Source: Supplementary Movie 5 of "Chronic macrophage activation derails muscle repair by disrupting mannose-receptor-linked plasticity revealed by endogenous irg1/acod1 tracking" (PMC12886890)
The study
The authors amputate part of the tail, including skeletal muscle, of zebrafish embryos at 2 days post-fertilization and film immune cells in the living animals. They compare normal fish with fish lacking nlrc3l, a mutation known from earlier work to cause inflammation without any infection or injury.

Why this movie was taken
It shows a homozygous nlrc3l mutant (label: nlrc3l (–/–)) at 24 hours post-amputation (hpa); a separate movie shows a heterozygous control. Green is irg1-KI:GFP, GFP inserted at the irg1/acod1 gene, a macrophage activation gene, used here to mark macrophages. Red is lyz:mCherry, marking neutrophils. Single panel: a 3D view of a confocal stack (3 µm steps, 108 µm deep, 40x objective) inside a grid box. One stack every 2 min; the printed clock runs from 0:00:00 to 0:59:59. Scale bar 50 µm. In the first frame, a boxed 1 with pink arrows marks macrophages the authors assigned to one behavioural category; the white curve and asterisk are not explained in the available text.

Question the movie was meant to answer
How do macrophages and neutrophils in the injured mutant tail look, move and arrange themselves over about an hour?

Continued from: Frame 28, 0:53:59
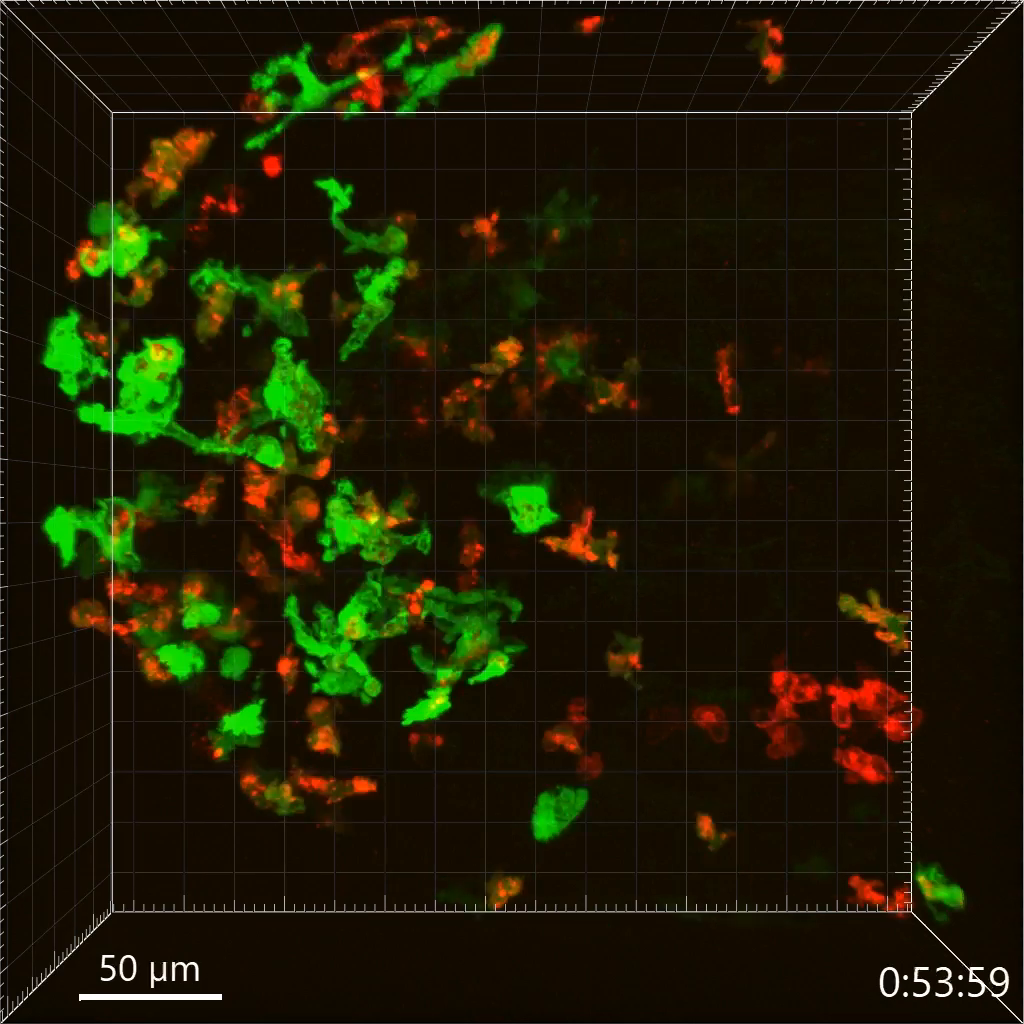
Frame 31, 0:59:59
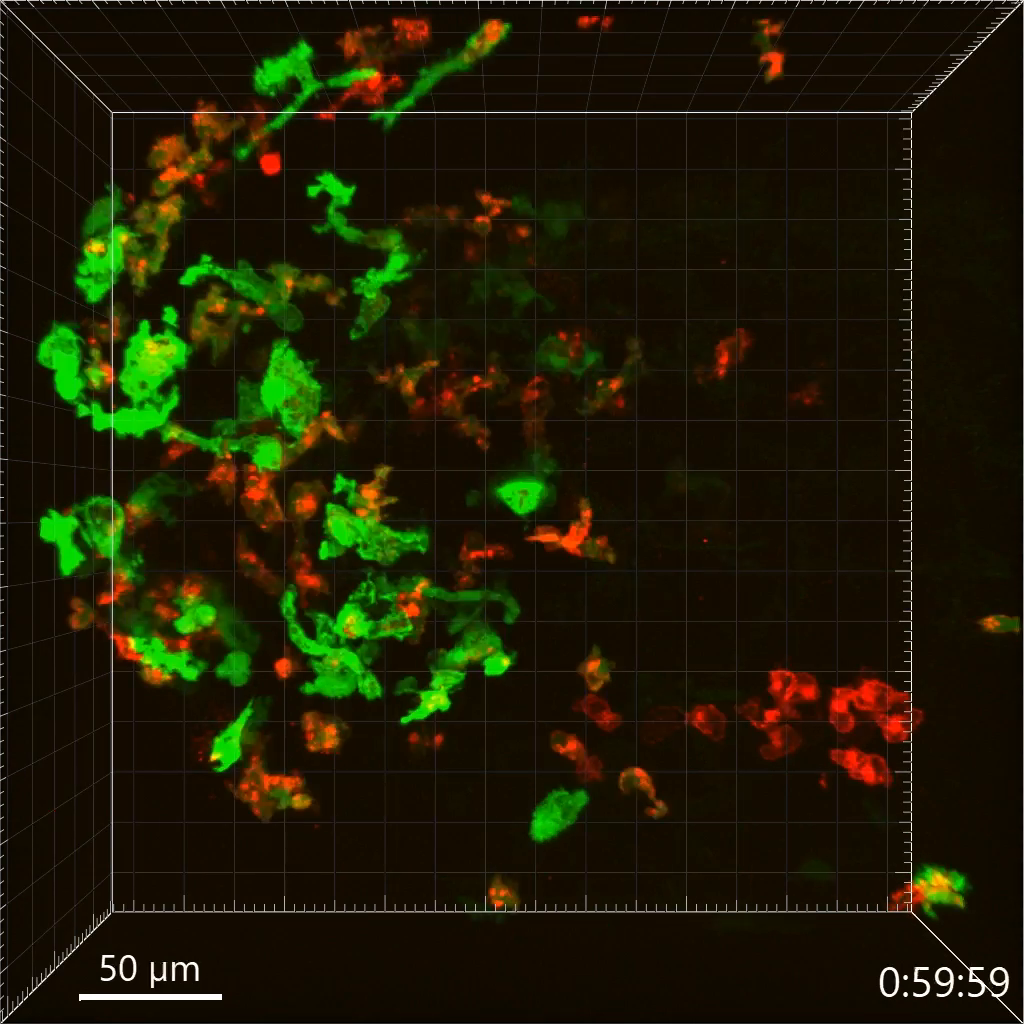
The macrophages stay at the wound with their meals still inside them. The migrant at the margin now contains compact mCherry-containing bodies within its GFP outline, one about 6 µm across, and has elongated again. The mCherry that lay outside its rim has moved away, so apparently only part of the target was taken. The engulfing macrophage still holds its two bodies. GFP makes them look blurred, but their mCherry has not declined, so digestion is either slow or beyond what an acid-resistant reporter can show. A gap lies beneath the upturned end of the lower macrophage, so the two are separate cells, not joined as they earlier looked. A neutrophil apparently crawled woundward along its long process, about 20 µm in six minutes, without being taken up.

At the dorsal margin, double-signal cells re-form a chain. Trunkward, one double-signal cell apparently crawled about 40 µm away from the wound, while a ventral one moved roughly 28 µm woundward. The rounded ventral group stayed put.

After an hour, inflammation shows no visible resolution: neutrophils still travel both ways through a restless, gappy macrophage cluster. Over the same hour, the heterozygous control keeps its macrophages densely packed, with rounded and columnar cells filling the stump and few neutrophils. That contrast fits a role for nlrc3l, within the limits of one animal each.

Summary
Innate immune cells occupy an injured tail: damaged tissue recruits neutrophils and macrophages, and macrophages normally clear debris before inflammation subsides. nlrc3l restrains macrophages, and uninjured mutants already express irg1 (PMC9110401), so irg1-KI:GFP does not report the wound response alone. Macrophages stayed clustered at the stump for the hour while reshaping. A ring around unlabelled space (0:00:00) opened by about 0:04, and its wound-side cell moved to the margin by 0:15:59. A wound-edge crescent (0:29:59) split by 0:37:59, leaving a neutrophil outside. A dorsal macrophage crawled about 40 µm to the margin from 0:29:59 onward, cupped an mCherry-bright cell at 0:51:59 and apparently enclosed part of it by 0:53:59. Another macrophage carried two mCherry-containing bodies throughout, without loss of mCherry. mCherry at the tip of a long process vanished at about 0:48 as neutrophils left, so that was probably overlap. Neutrophils and double-signal cells crawled tens of micrometres toward and away from the wound, roughly 3–5 µm/min, while a rounded ventral group stayed put. Inflammation did not visibly resolve.

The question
The movie largely answers the question for this animal. Mutant macrophages are large, ruffled, branched or elongated. Most reshape in place: about 60% of the area they cover is still covered ten minutes later, against about a quarter for neutrophils. The arrows mark a category the authors call highly motile and surveying, yet the arrowed macrophages shifted only about 10–15 µm in the hour; the marginal migrant fits that name better. Both cell types concentrate at the stump, apart from ventral neutrophils probably in blood-forming tissue. Most contacts are brief, with one long-held meal and one apparent new uptake. The heterozygous control looks different: macrophages pack the stump, including rounded and columnar arrays absent here, and neutrophils are several-fold fewer. This fits nlrc3l loss disturbing macrophage organisation and letting neutrophils accumulate, but it is one animal each with unknown display settings. Depth overlap limits every claim of contact or uptake, and one hour shows neither arrival nor resolution.

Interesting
Many motile, branched cells carry both reporters throughout (0:29:59, 0:45:59). Bleed-through is unlikely, since the rounded ventral neutrophils are as rich in mCherry but low in GFP. Neutrophils may switch on irg1, as in mouse lung infection (PMC11567624), or belong to a mixed-marker subset like the mpeg1-positive wound neutrophils of injured larvae (PMC7604347); macrophages could also retain eaten mCherry. Co-expression is moderately likely. An independent macrophage marker and sorted-cell RNA would distinguish these.

The apparent uptake at the margin (0:51:59 to 0:59:59) suggests that phagocytosis is not wholly lost without nlrc3l, though clearance may be slow. Confidence is moderate. A phagosome-membrane marker, optical sections and counts in mutants and controls would test it.

A round, mCherry-bright body about 7 µm wide near the dorsal wound is never taken up. It drifts slowly dorsally, by about 6 µm, while the ventral group drifts ventrally by a similar amount, so the tissue itself is probably widening by swelling or growth. The foremost macrophages end roughly 15–35 µm farther outward; most of that is crawling by individual cells, and the rest may be this widening. Tracking labelled muscle nuclei would separate them.

